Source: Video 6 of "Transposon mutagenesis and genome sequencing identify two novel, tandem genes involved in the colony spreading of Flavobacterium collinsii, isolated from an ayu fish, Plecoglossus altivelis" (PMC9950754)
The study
The authors work on Flavobacterium collinsii GiFuPREF103, a gliding bacterium isolated from the gills of a diseased ayu fish. They made transposon insertion mutants and compared them with the wild type in gliding on glass, colony growth on agar, and biofilm formation.

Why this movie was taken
It is one of three matching movies of colony margins (wild type, FTN25, FTN26). This one should be FTN26, with a transposon in lbp26, a gene for a predicted lipopolysaccharide biosynthesis protein. The colony grows on MCP agar. The inverted plate is viewed from underneath by phase contrast with a 20× objective. There is a single panel and no fluorescent marker; the brown tone is not a stain. The printed clock runs from 0:00:00 to 0:30:00 (30 min). The paper states one image every 30 s, but the file's 121 frames suggest about 15 s per frame, so the interval is unsure. Scale bar 100 µm.

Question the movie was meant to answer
How does the colony margin of this strain change over half an hour, and how do the bacteria there move?

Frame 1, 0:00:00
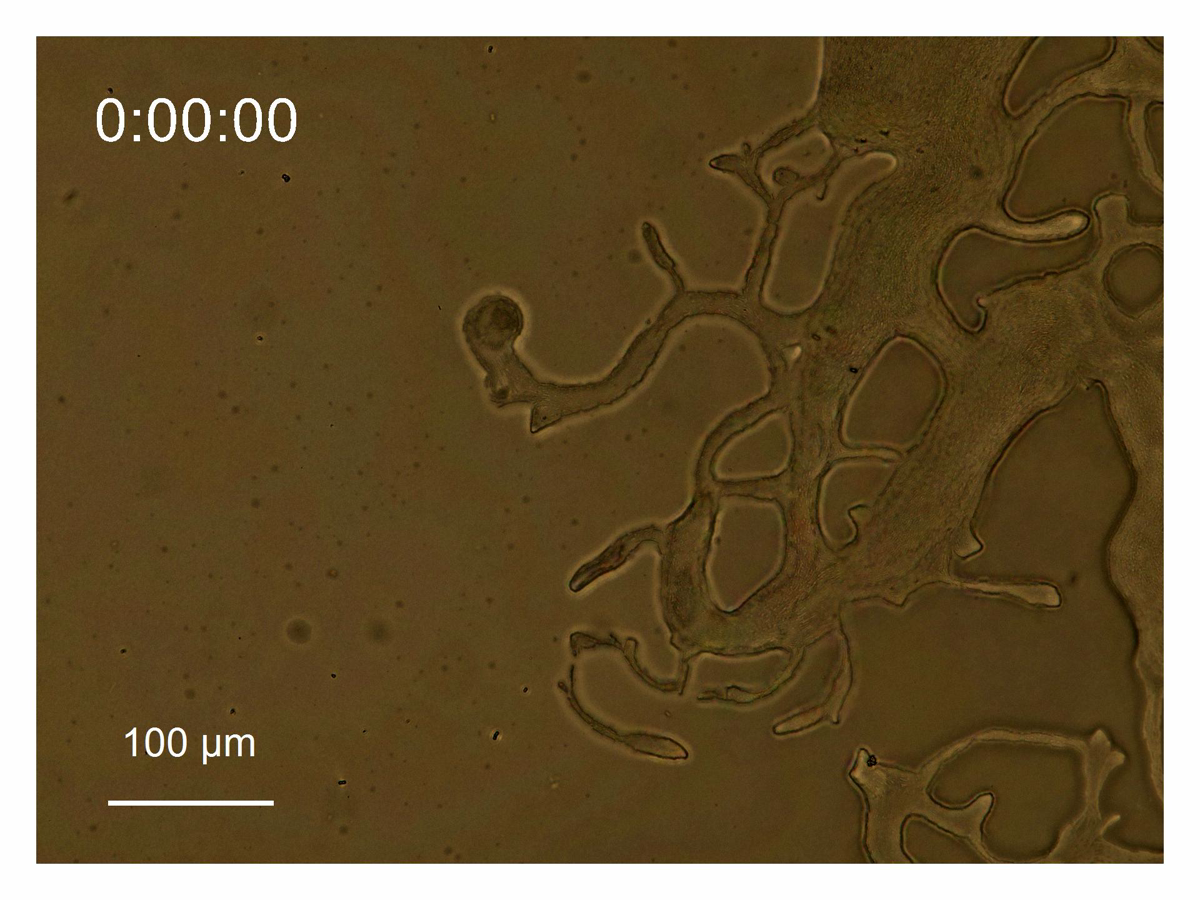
The colony margin is a collective of thin, rod-shaped Flavobacterium collinsii cells spreading over agar without flagella. In related flavobacteria, proton-motive-force-driven motors in the cell envelope carry adhesins such as SprB along the cell surface. The type IX secretion system exports these adhesins, and when they grip the substrate the cell glides. On agar, gliding cells typically move as groups in a shared film of fluid. This strain, presumably FTN26, has a transposon in lbp26, so its lipopolysaccharide may be altered. That could change adhesion, surface wetting or adhesin function without touching the motor itself, and the movie tests whether the margin still remodels and its cells still move.

The colony already has a spreading architecture rather than a smooth, compact edge. Broad trunks of packed cells give off arms some 10–20 µm wide that curve, branch and join, enclosing islands of apparently bare agar. Fine streaks within the trunks suggest that neighbouring rods lie roughly parallel, as they would in streams, though single cells are barely resolved. The farthest arm ends in a rounded, darker knob, probably a dense or layered cell cluster. Hooked tips and blunt tongues projecting into the gaps may be advancing or retreating groups; one frame cannot show which.

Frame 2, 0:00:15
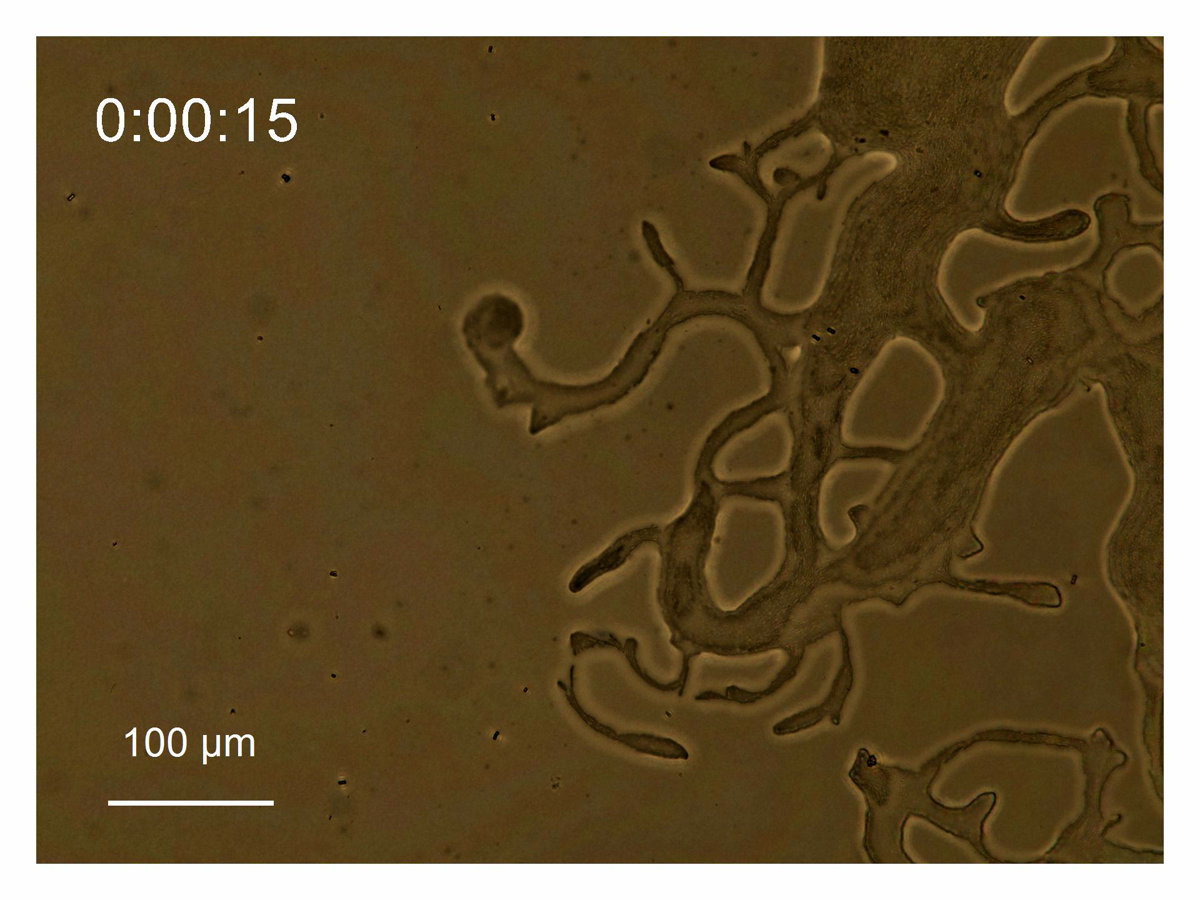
The margin holds its shape over these 15 s: the arms, their tips and the bare islands they enclose stay in place to within a micrometre or two. The darkening of the trunks and the bright rims around the gaps come from a focus shift, so they do not mean that cells became denser or thicker.

On glass, gliding flavobacteria commonly cover one to a few micrometres per second, so an edge keeping pace with freely gliding cells would have moved well over 10 µm. Here it did not, probably because cells at the edge are held by neighbours and by the surface tension of the fluid film, and must push outward as a group. That would be expected of any strain and does not yet point to lbp26.

Streaks still follow the trunks' long axes, consistent with aligned rods, but two frames cannot show whether cells stream within them. The terminal knob stays dark yet blurs at the new focus, which fits a raised, layered cluster.

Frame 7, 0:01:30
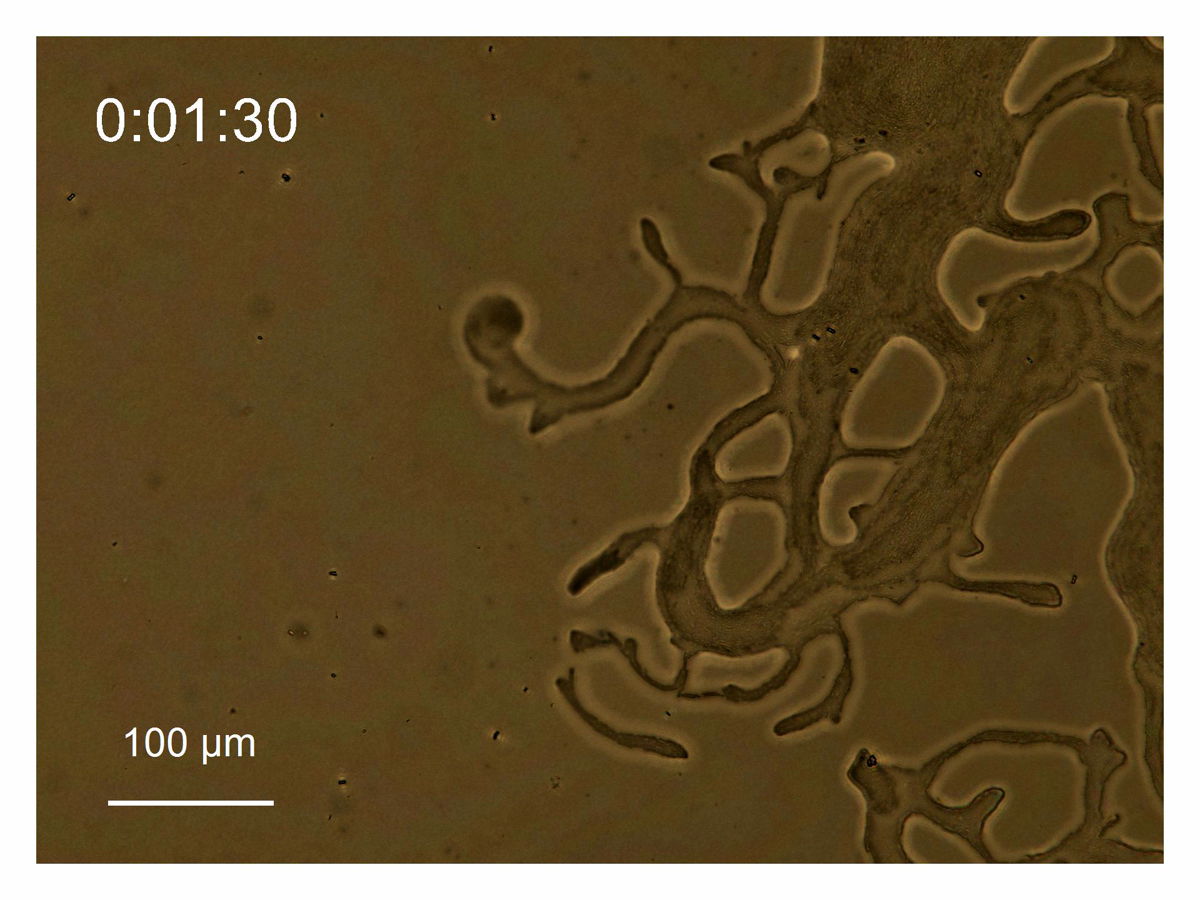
The outer margin is now remodelling at its finest branches while the colony as a whole barely advances. Below the main loop, a slender tongue whose tip stood several micrometres from a neighbouring stalk now appears to meet it, turning an open bay into an enclosed island. Inside the small ring beside the upper trunk, a knob of cells is filling in sideways along the branch it stands on, narrowing the notch between them, while its free end stays put. The tongue's contact supports the idea that the network's islands form partly when branches fuse around bare agar, rather than only when cells withdraw from covered ground.

The cells probably glide as groups along these arms, and once two fluid films touch, surface tension could help draw them together. Those local changes of a few micrometres in 75 s are far slower than free gliding on glass, consistent with collective, film-limited movement. The distal knob stays dark and almost in place, so its cells are not visibly driving the arm outward. Growth alone is unlikely to move a tip this quickly, but individual gliding cells are not resolved.

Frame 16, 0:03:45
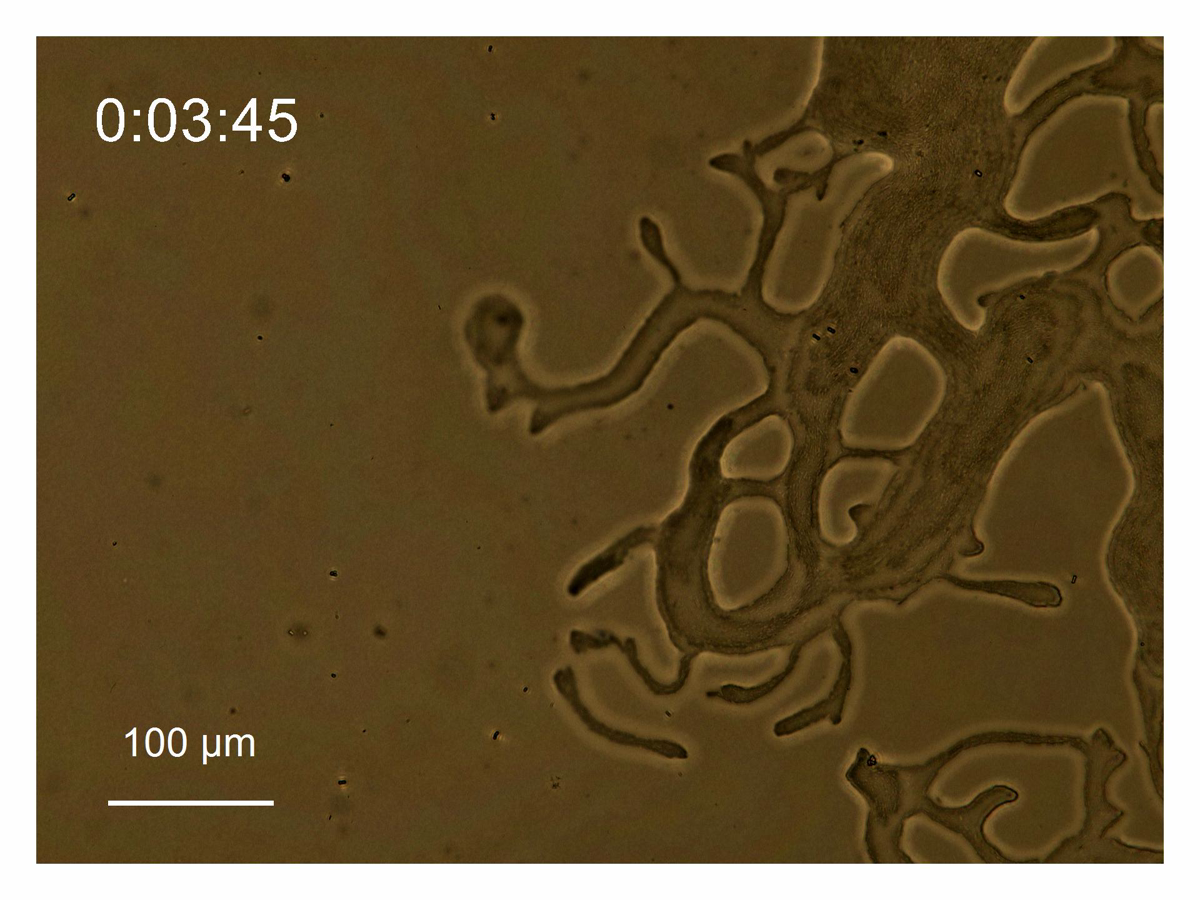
The cells are rearranging the network in both directions, fusing some branches and parting others, with almost no net outward advance. The slender tongue below the main loop held its contact for less than a minute: by 2:00 its thin neck snapped, leaving a stub on the stalk that the stalk then absorbed, and the tongue's new tip now lies well over 10 µm back. The enclosed island is an open bay again, and some cells have probably passed from one branch to the other. On the colony side of the upper trunk, another tongue has merged with the facing branch, and a pinhole of bare agar where the outer arm meets the trunk has closed over. A hooked tip in the lowest ring has lengthened by several micrometres. Tips therefore extend and retreat within minutes, as expected if groups of cells glide along the arms and reverse, with the fluid film rupturing or coalescing as they go.

The distal knob has lost most of its dark, rounded mass while its neck has filled out, and its outline has barely advanced. Its layered cells have probably spread out or moved back into the arm, although focus may add to the paling. This strain clearly retains collective rearrangement; single-cell gliding remains unresolved.

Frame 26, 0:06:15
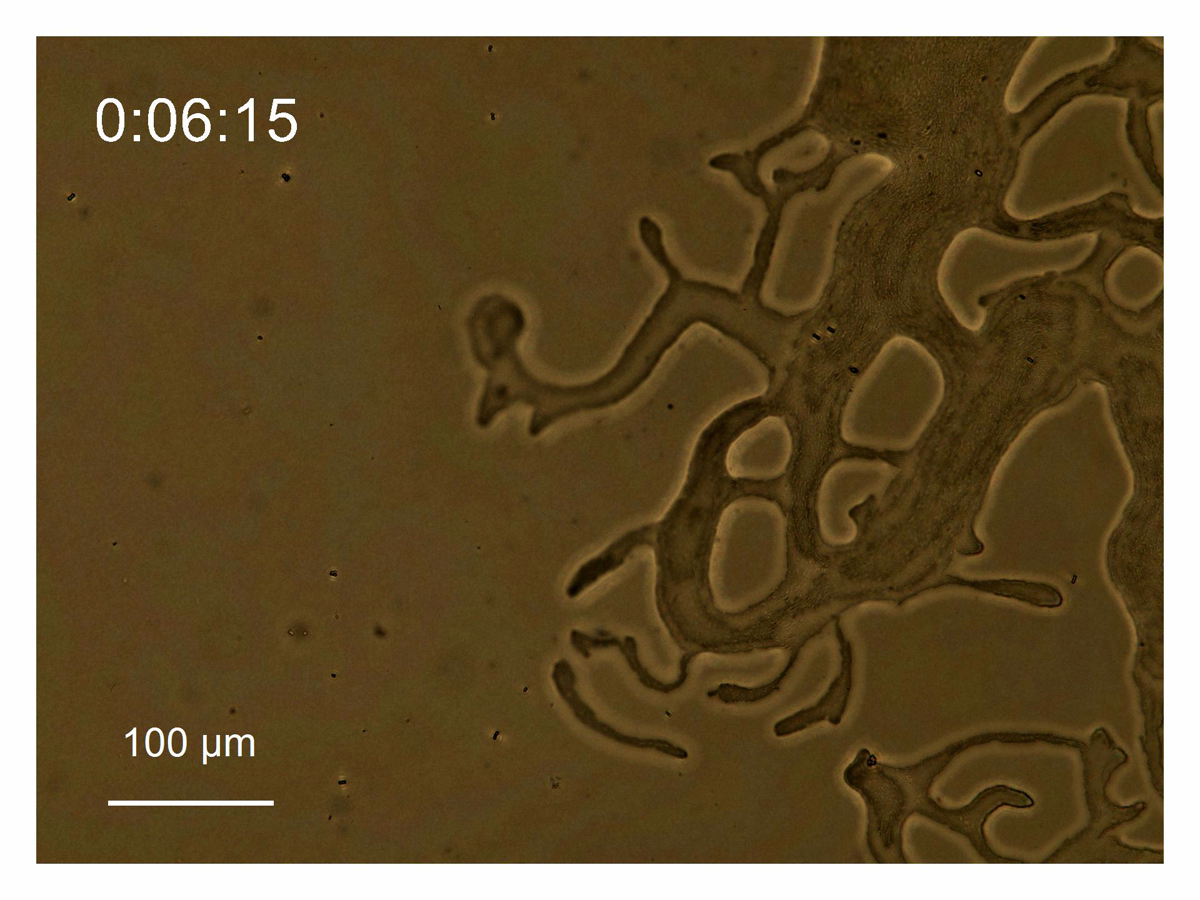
The cells are still moving through a network whose overall layout holds, with most change inside existing arms. Dark patches and streaks within the trunks rearrange while the outlines stay put, which suggests that aligned cells stream past one another without pushing the edge outward, although their direction and individual paths are unresolved. The outer arm of the main loop has broadened and the small island beside it has shrunk slightly, so cells have probably flowed or spread into that stretch.

Extension is limited to a few tips. The hooked tip in the lowest ring has advanced by roughly 10 µm, another prong has lengthened beside that ring, and a small point below the distal knob has sharpened outward. The hook's pace, about 4 µm per minute, again fits group movement restrained by the fluid film. The knob keeps its position with a paler centre, consistent with redistribution of its cells. The mutant therefore keeps remodelling locally with little net spreading; without wild type here, that cannot be assigned to lbp26.

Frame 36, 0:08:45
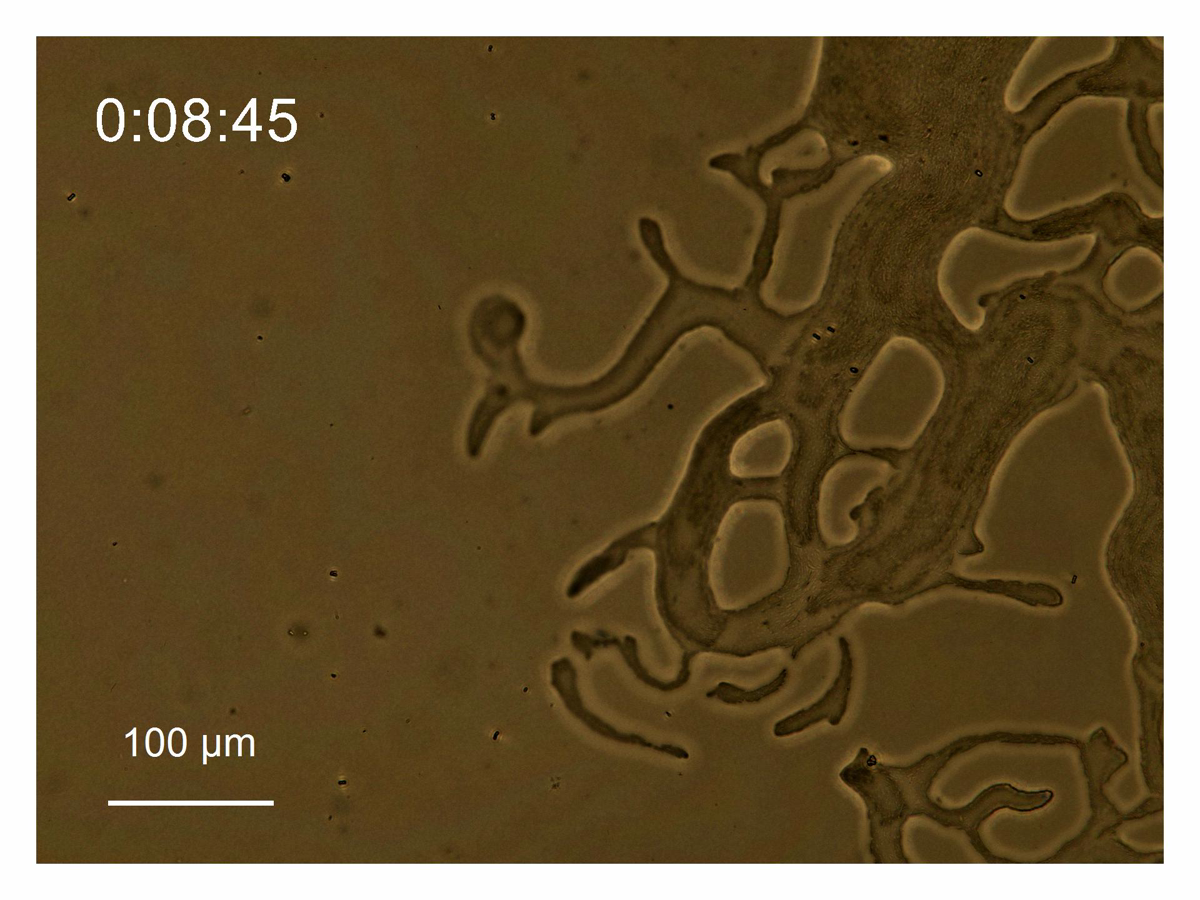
Cells are now pushing out a new finger at the far end of the outer arm. The small point below the distal knob has grown into a tapered projection, advancing about 20 µm, slowly at first and then steadily at 7–8 µm per minute. The neighbouring tooth on the same arm barely moves, so the advance is local, probably an aligned group of gliding cells deforming the film edge. The knob stays in place while its neck thins slightly, so its cells might be feeding the finger, but their paths are unresolved.

Below the main loop, the bases of two prongs have thinned and now appear parted from the loop, leaving isolated groups of cells on the agar. Their outer ends hardly moved, suggesting that cells drained from the necks until the film broke. In the lowest ring, the hook gained roughly another 12 µm, and the prong beside it appears to have bridged to the neighbouring branch. Outgrowth, fusion and separation therefore continue together.

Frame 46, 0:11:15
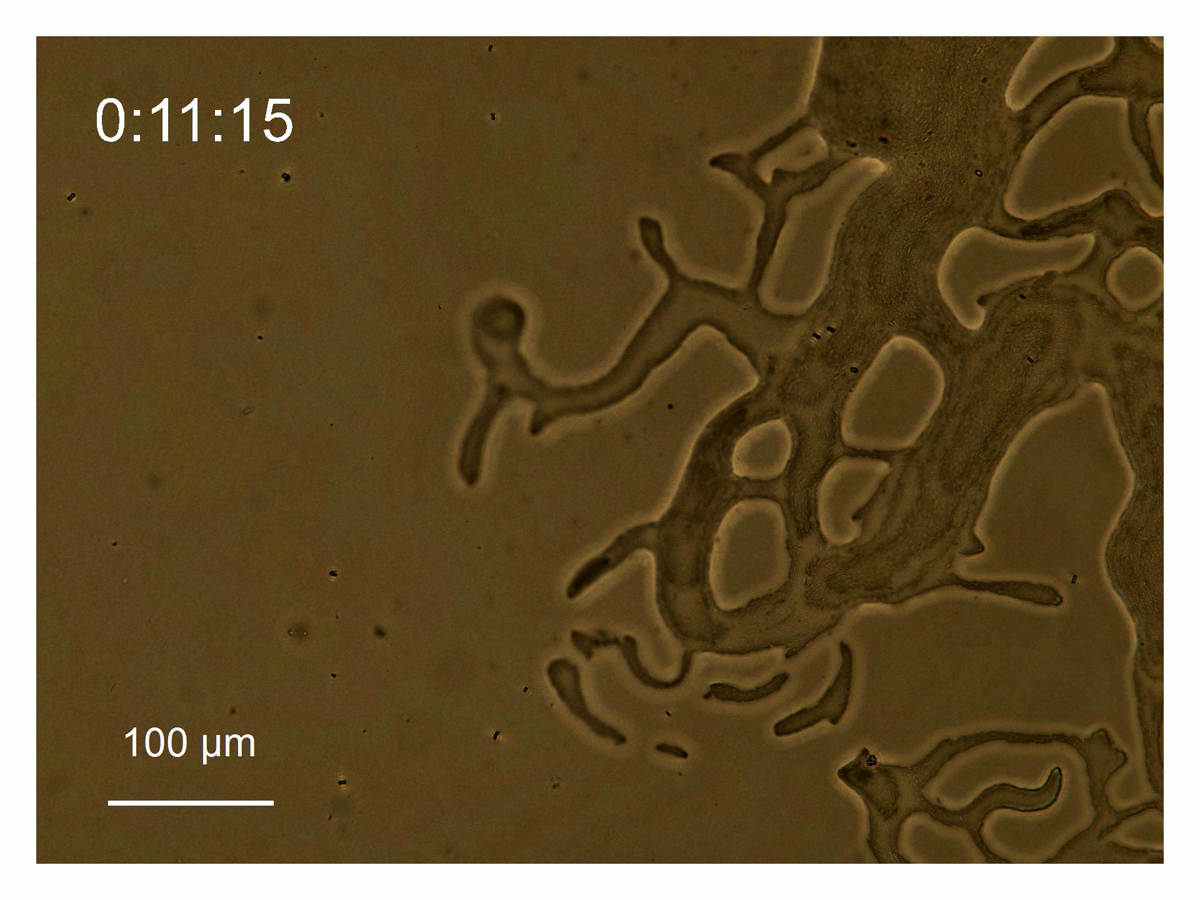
Cells keep extending the outer finger while thin strands below the main loop fall apart. The finger gains about another 17 µm at a steady 7 µm per minute, with a dense tip and a narrower base. The knob beside it barely shrinks, so the arm may be supplying cells as well as, or instead of, the knob.

The detached outer strand splits early in the interval, leaving a short fragment and a longer piece. Their far ends hold position while the facing ends lie roughly 20 µm apart, and the longer piece looks stouter. Cells probably withdrew from a thinning stretch until its film broke, with surface tension helping the pieces shorten; gliding and capillary retraction cannot be separated here.

In the lowest ring, the hook extends and bends instead of running straight, as an aligned group of rods might when steering collectively. In the half-moon island, the inner tongue has largely drawn back or merged into the wall. Shifting streaks within the trunks suggest continued internal flow.

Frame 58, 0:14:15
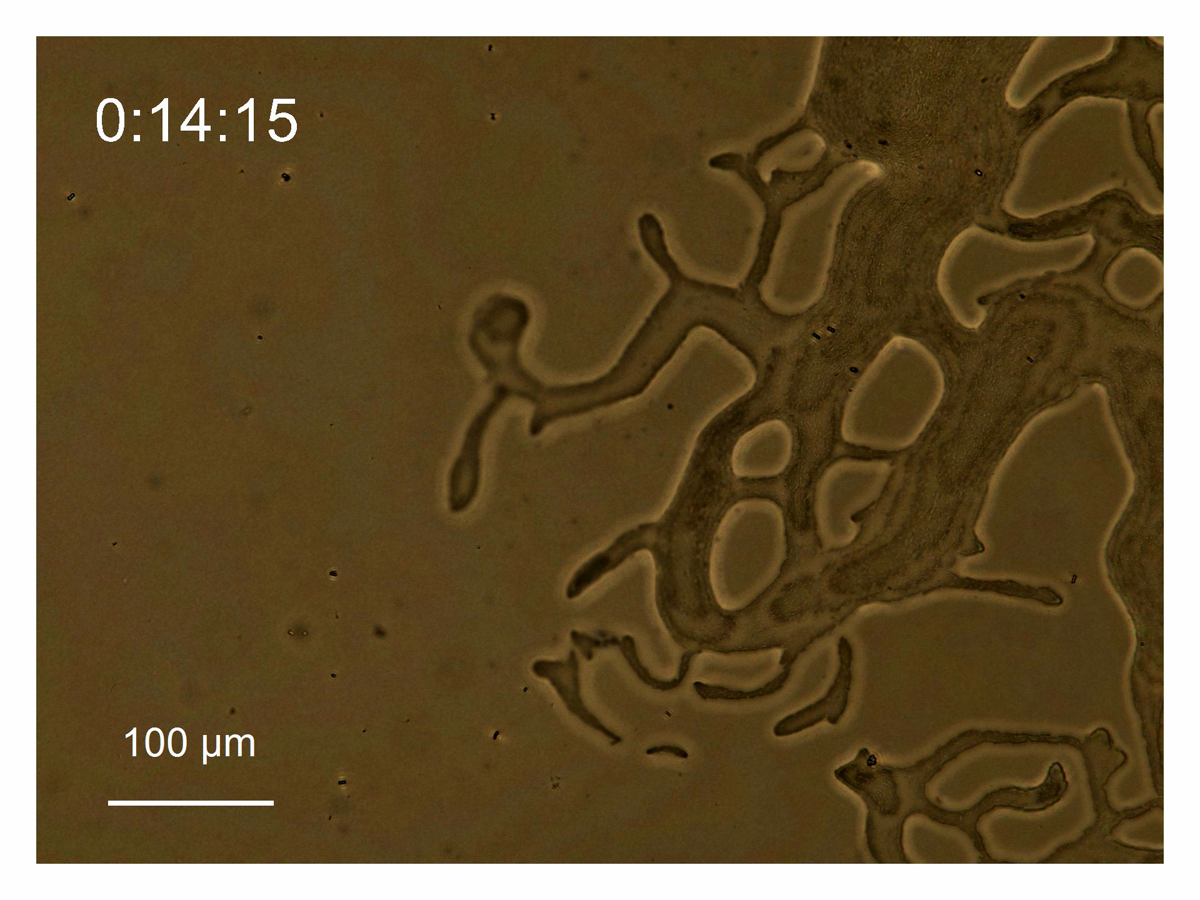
Cells cut off from the colony are still active: the longer detached strand, blunt-ended before, grows a forked end, one prong reaching about 9 µm outward and the other sharpening toward the nearby end of the loop's branch. No trunk feeds this group, and surface tension alone should round it up rather than branch it. This favours its own cells gliding as cohesive groups and weakens a purely capillary explanation. The short fragment likewise lengthens slightly as it thins. Another isolated strand has just rejoined the underside of the main loop, so separation here is reversible.

The outer finger adds about 17 µm, slightly slower than before at roughly 6 µm per minute. Its shaft narrows while its end swells into a club, later with a paler centre. Cells are probably moving into the tip faster than the arm resupplies the shaft; the knob beside it shows no matching loss. The hook in the lowest ring stops lengthening and thickens at its tip, perhaps because arriving cells pile up behind a stalled film edge.

